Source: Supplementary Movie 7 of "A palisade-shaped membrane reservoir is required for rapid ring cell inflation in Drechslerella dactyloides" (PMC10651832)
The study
The fungus Drechslerella dactyloides makes constricting rings, each of three ring cells on two stalk cells, as nematode traps; ring cells can inflate inward when a nematode rubs the inside of the ring or when hot water is applied. The authors study how ring cells mature and supply plasma membrane for inflation, and test genes linked to vesicle fusion, including DdSnc1, which encodes a v-SNARE protein.

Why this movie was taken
It belongs to a set of three, showing wild type, the DdSnc1 deletion mutant and the complemented strain. This one is the complemented strain, DdSnc1C: the deletion mutant with DdSnc1 put back under its own promoter. It is a single transmitted-light view of hyphae, a ring and live nematodes (the paper uses Caenorhabditis elegans). No fluorescent marker or stain is described, so the greenish tint should not be read as a reporter. No clock or scale bar is visible in the frames supplied; frame interval and scale are not stated.

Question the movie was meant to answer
When a nematode meets a ring of the complemented strain, what do the ring and the nematode do?

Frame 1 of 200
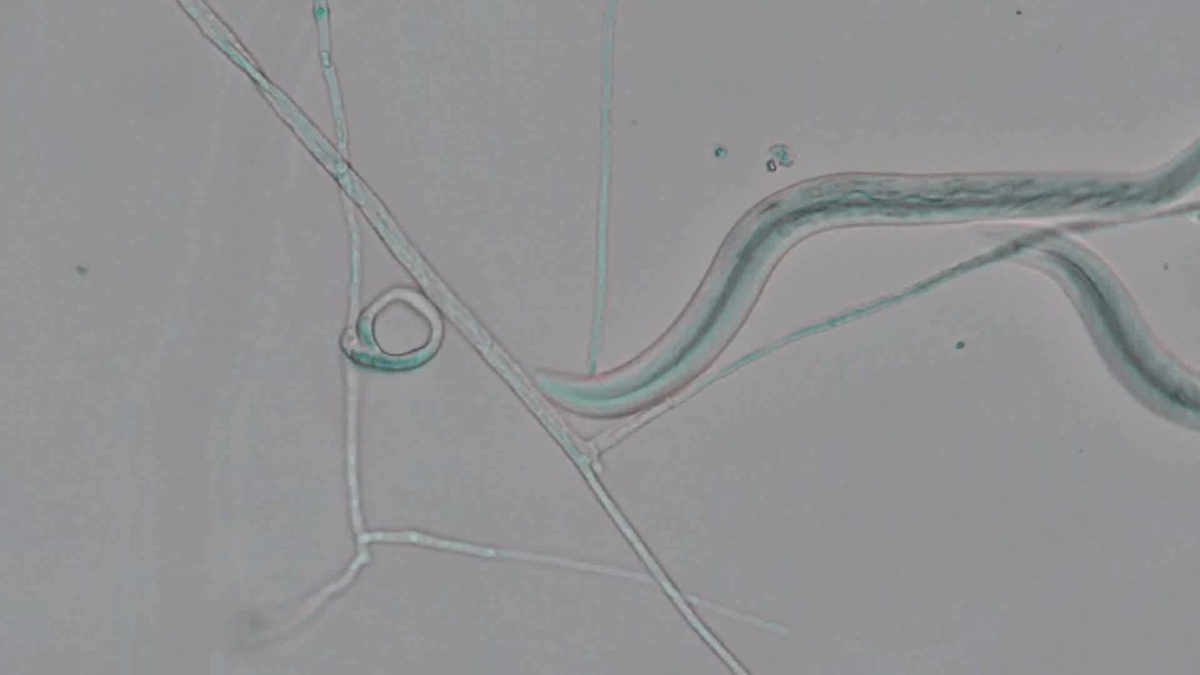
The trap is open and waiting: the ring cells are still slender and curve around an empty lumen, beside a thicker hypha. Three ring cells on a short two-celled stalk form each trap, although their septa cannot be told apart here. When a nematode rubs the inner face, the ring cells can take up water and swell inward; in related work this takes a second or less and is irreversible. Such swelling demands much more plasma membrane than a slender cell displays, and since a lipid bilayer stretches only a few percent, the extra area must come from stored membrane. Vesicle fusion is a likely source, and DdSnc1, as a v-SNARE, would sit on vesicles and pair with SNAREs on the target membrane to drive it. This strain has the gene restored, so the test is whether its ring closes and holds prey, tying any mutant defect to the loss of DdSnc1.

A nematode lies with its tapered end against the thick hypha, a short distance from the ring, and a second worm is farther off. The lumen is roughly as wide as the nearer worm's body, so the tapered end could enter and touch the inner walls. Nothing has yet triggered the ring, and a still frame cannot show whether it is mature enough to respond.

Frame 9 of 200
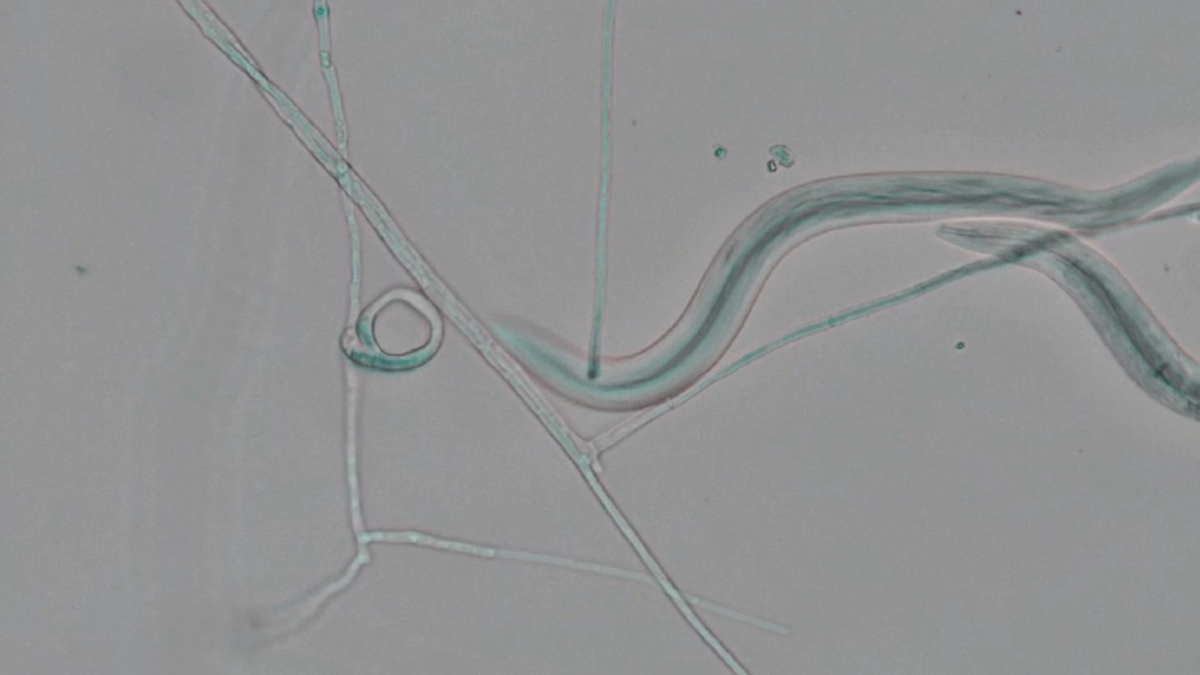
The nearer nematode is crawling toward the trap, but the ring has not been touched and its cells stay slender around an open lumen. The worm's tapered end slides up along the thick hypha and stops less than a ring's width from the ring. The body follows much the same curved path, with its bends almost fixed in place. That is how C. elegans crawls: dorsal and ventral muscles contract alternately, and the bends push backward on the surroundings to drive the body along. The advancing tip is probably the head, though a reversing worm could lead with its tail. It has blurred as it meets the hypha, so it is probably riding over or under it.

The second worm also advances, with its blunter end emerging beside the first worm's body. Two worms moving this close leave the ring uninflated, which fits a trigger that needs contact with the inner wall, although this interval does not test it.

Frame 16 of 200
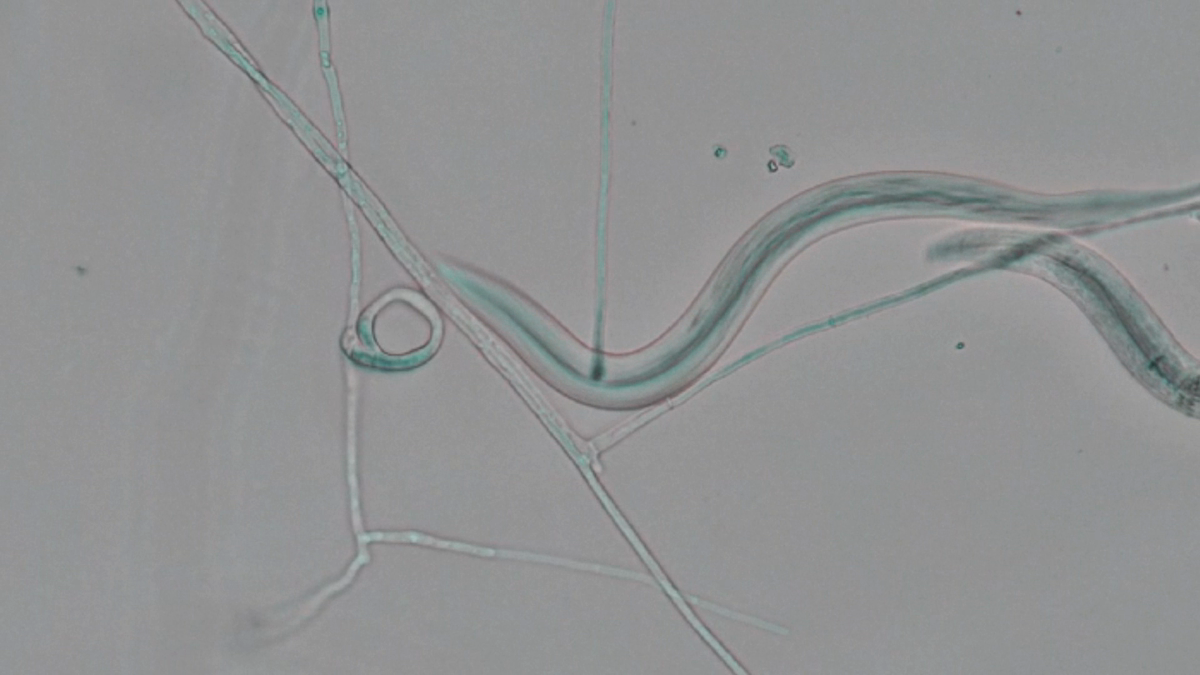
The ring stays uninflated as the nearer nematode slides past its outside, with the hypha between them. The worm's leading tip has moved along the hypha until it is level with the ring, but has not crossed over. It therefore seems to be following the hypha, rather than riding over or under it as I suggested earlier. The bend beside the hypha holds almost still while the body passes through it, so crawling continues. The trailing end now narrows to a thin taper, probably the tail, which strengthens the case that the head leads.

The second worm advances only slightly and swings its blunt end toward the thin hypha, probably a head movement used to explore.

The ring cells remain slender around an open lumen, so a worm's close passage does not trigger them here. That fits a need for contact on the inner face, but says nothing yet about whether restored DdSnc1 lets the ring inflate.

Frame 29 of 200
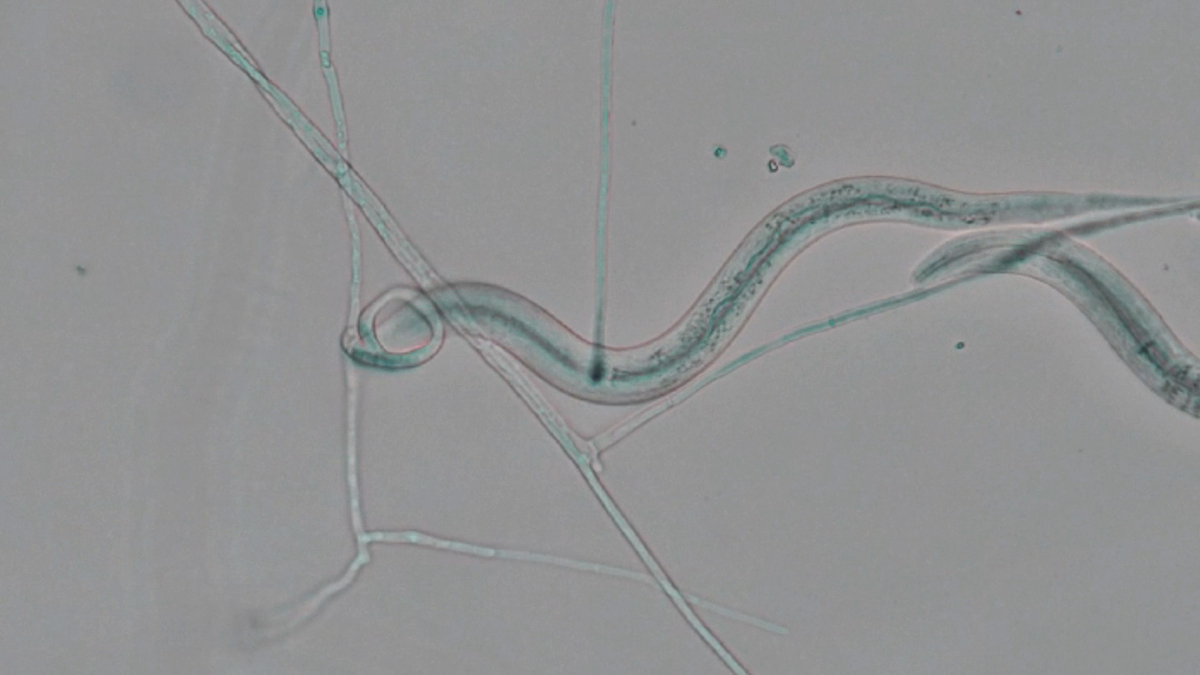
The nematode has reached the trap, but the ring has not visibly inflated. For most of the interval the worm's front end only creeps along the far side of the hypha. It then lifts out of focus and swings quickly across, so that its tip lies in or over the ring's lumen. My earlier idea that it was simply following the hypha held only until this turn.

Gut granules, now in focus, begin well behind the leading tip. The granule-free stretch ahead is probably the pharynx, which strengthens the case that the head leads.

The ring cells stay slender and the lumen keeps its size and outline, so the head has not yet deformed or clearly tilted the ring. Whether it is threaded through the ring or resting on top is unclear. The lumen is only about as wide as the worm's thicker body, so the slim head could enter with room to spare. If it is inside, the inner wall may now be receiving its first contact, and the absence of swelling could mean that contact is too recent or too weak. It does not yet show whether restored DdSnc1 supports inflation.

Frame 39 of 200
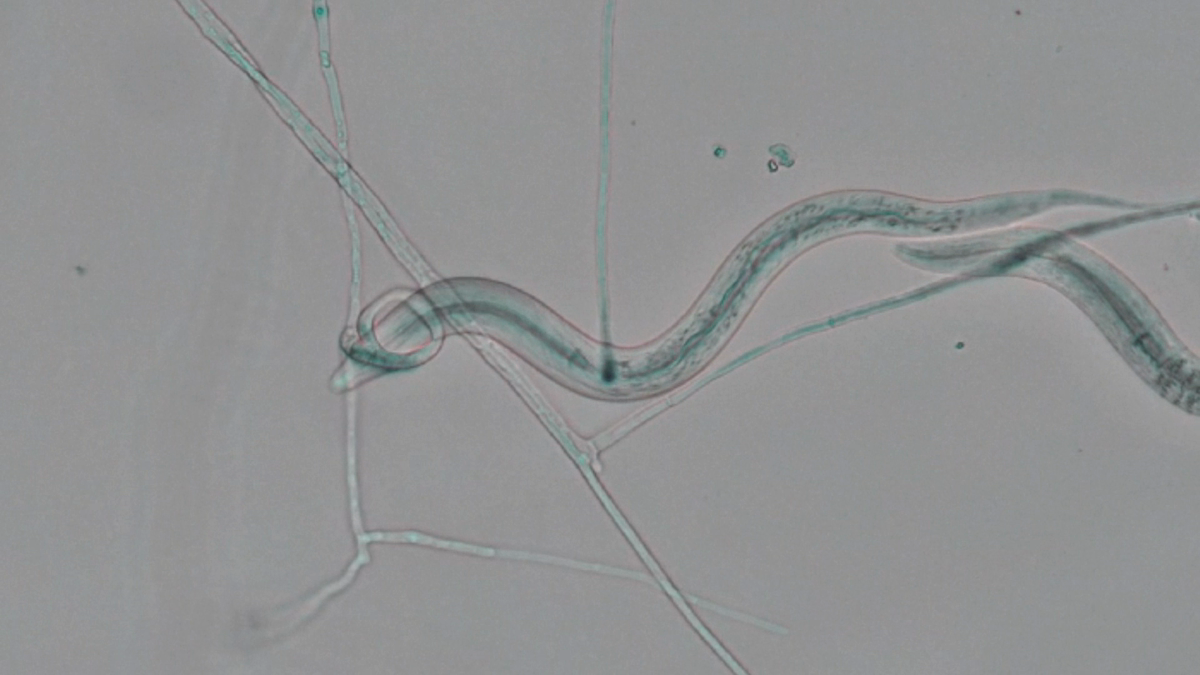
The nematode has pushed its head past the ring, and the ring cells still have not inflated. The head edges forward through the first part of the interval. Its narrow tip then shows beyond the ring's far edge, next to the stalk, and projects further by the end. The tail is drawn forward while the body bends stay almost in place, so crawling muscle is still driving the head onward and nothing yet holds it.

The ring's outline crosses the head and the tip comes out on the other side, so threading now looks more likely than simple resting on top, though one focal plane cannot exclude a worm passing over or under. If it is threaded, the widening head is probably beginning to press and rub the inner walls. The ring cells nevertheless remain slender around a tilted lumen. The stimulus may still be below threshold, or the response may be delayed. DdSnc1's ability to restore inflation is therefore still untested.

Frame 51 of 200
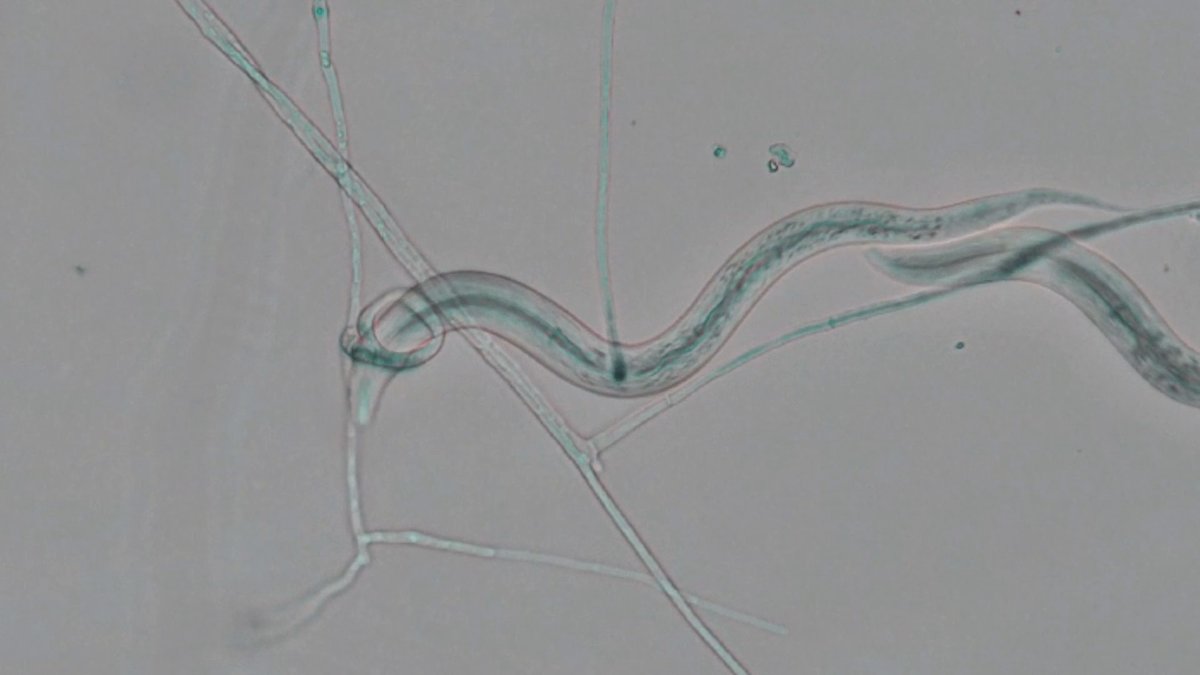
The nematode keeps threading itself deeper, and the ring still has not inflated. More of the head emerges beyond the ring's stalk side, and late in the interval its tip swings across to lie along the hypha that bears the trap. The tail is drawn forward only modestly, so the longer protrusion combines a slow advance with active bending of the head by its muscles. The body now turns sharply where it meets the ring, which favours threading, although a free head can also make such a bend.

If the worm is threaded, this turn should press and slide its cuticle against the inner walls. The ring cells nevertheless remain slender and the lumen tilted, so contact that has lasted since at least the previous note has not visibly triggered swelling. The response may need stronger rubbing or a delay; incomplete maturity or incomplete rescue by DdSnc1 also remains possible. The worm still moves forward, so nothing shows that it is caught. The second worm also advances a little, blunt end first.

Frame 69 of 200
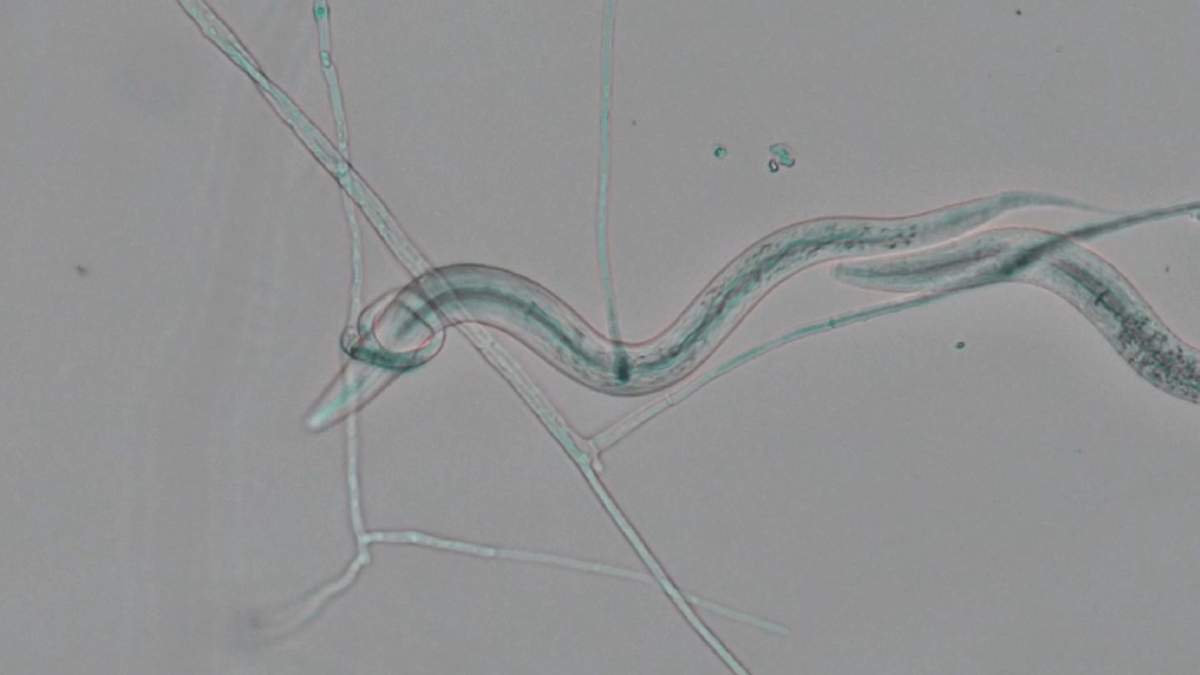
The nematode keeps pushing through the trap and now swings its head, yet the ring still does not inflate. The head first stays along the hypha that bears the trap, then sweeps across it midway through the interval and ends projecting straight and further out on the other side. The tail and gut granules move forward only a little, so slow crawling is combined with a faster bend by the head muscles. This could be ordinary exploration; nothing shows that the worm is struggling or held.

If the worm is threaded, a wider part of its body now occupies the lumen, and the swing should have rubbed or levered the inner walls. The ring barely shifts and its cells stay slender, so the force on them may be small or the worm may fit loosely. Sustained contact is apparently not sufficient so far, but a delayed response remains possible and DdSnc1 rescue remains untested.

The second worm edges its blunt end forward; its granules begin well behind that end, supporting its identity as the head.

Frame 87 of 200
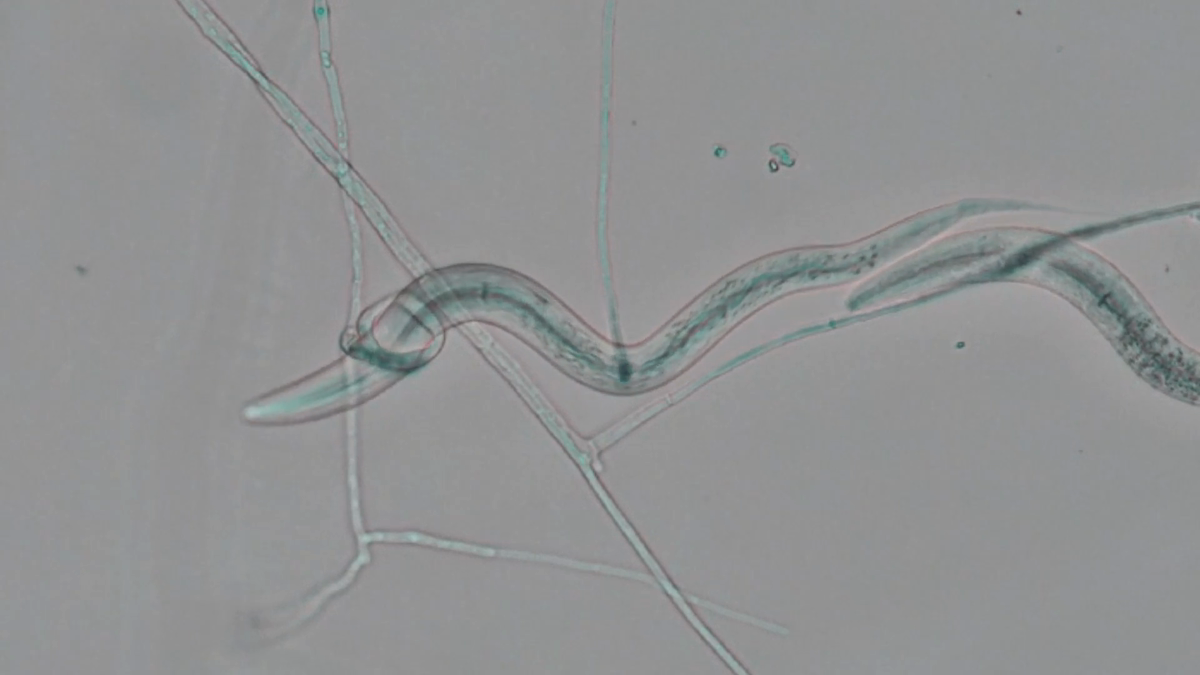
The nematode is now sliding bodily through the trap, and the ring still has not inflated. Its head barely advances at first, then moves out faster in the second half of the interval while curving gently away from its earlier line. The gut granules and tail come forward by nearly as much as the head extends, so this gain is mostly crawling, unlike the last interval, when head bending contributed more. The body bends stay nearly fixed as the body flows through them, and nothing is holding the worm back.

If the worm is threaded, a longer stretch of cuticle has now rubbed along the inner walls, and a thicker region fills the lumen. The ring neither shifts nor swells, so friction may still be low, and the body's increasing girth would be expected to raise it. DdSnc1 rescue therefore remains untested.

The second worm bends its head away from the first worm and onto the thin hypha, probably exploring.

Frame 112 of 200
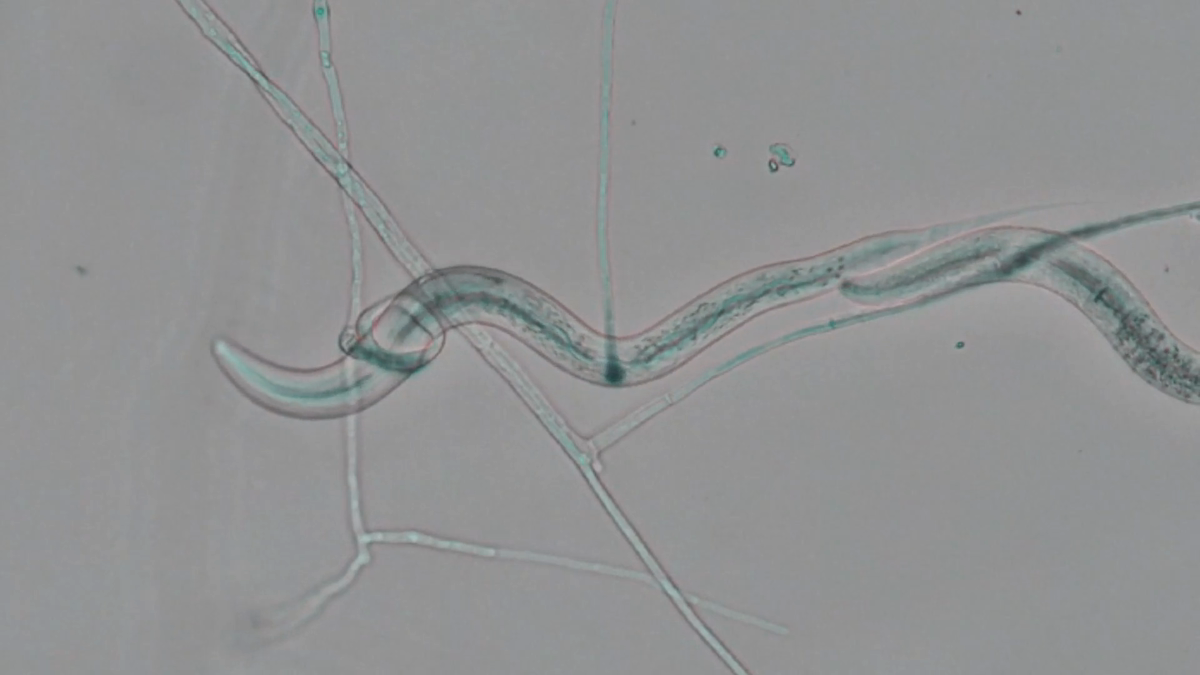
The nematode still slides through the trap, and the ring still has not inflated. Gut granules move steadily toward the ring while the body bends stay almost in place, so crawling continues and nothing holds the worm. Its freed head curls progressively into an arc opposite to the bend at the ring. This is probably the start of the next crawling wave: in C. elegans, head bending sets the path and more posterior muscles repeat it as they follow. Exploration could look the same, but the smooth curl does not suggest thrashing against a grip.

If the worm is threaded, fresh cuticle is still passing along the inner walls, yet the ring neither shifts nor swells. Duration of contact alone therefore seems a poor trigger, though this ring's maturity and its ability to inflate with DdSnc1 restored remain unknown.

The second worm reverses its earlier head bend and, late in the interval, brings its head against or across the first worm's rear, probably while exploring.

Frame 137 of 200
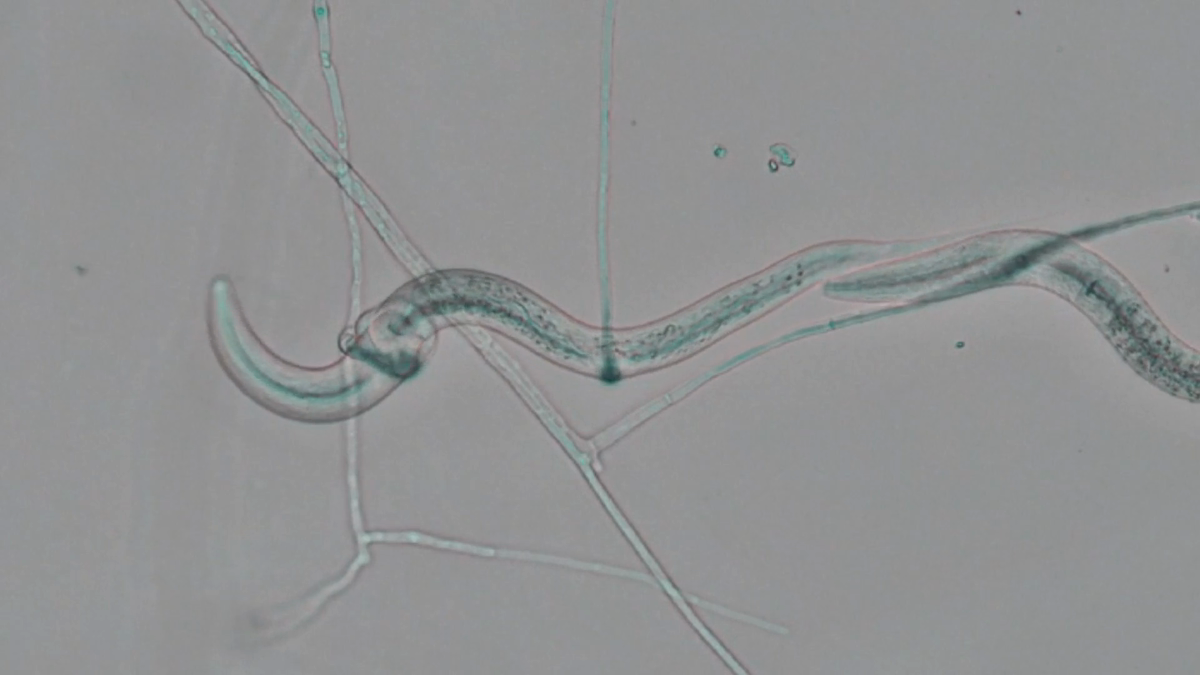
The trap fires: after a long period without response, ring cells begin to swell inward against the nematode. They stay slender until just before the end of the interval. At the last change of image, the cells on the side away from the stalk's inner limb thicken abruptly, to about twice their former width in one of them, and bulge into the lumen, while the cell curving back from the stalk is still slender. The cells therefore do not all swell together, and the squeeze is so far uneven. The bulge presses on the body where it crosses the ring, which settles the earlier uncertainty: the worm was threaded through it.

Beforehand, the worm crawls further in and then nearly stalls as a dark mark, probably the grinder in the rear bulb of its pharynx, comes to lie inside the lumen. Its body there is about as wide as the lumen, so it was probably pressing hard on the inner walls; the head also curls back just before and during closure, which could lever the ring or, at the end, be a reaction to the squeeze. Neither shows which stimulus fired the trap.

Such abrupt swelling probably reflects rapid water entry, with stored membrane released to cover the larger surface; neither is visible here. This ring is therefore mature and able to inflate with DdSnc1 restored, which is consistent with rescue, although attributing it to DdSnc1 needs the mutant comparison. Whether the grip completes and holds is still to be seen.

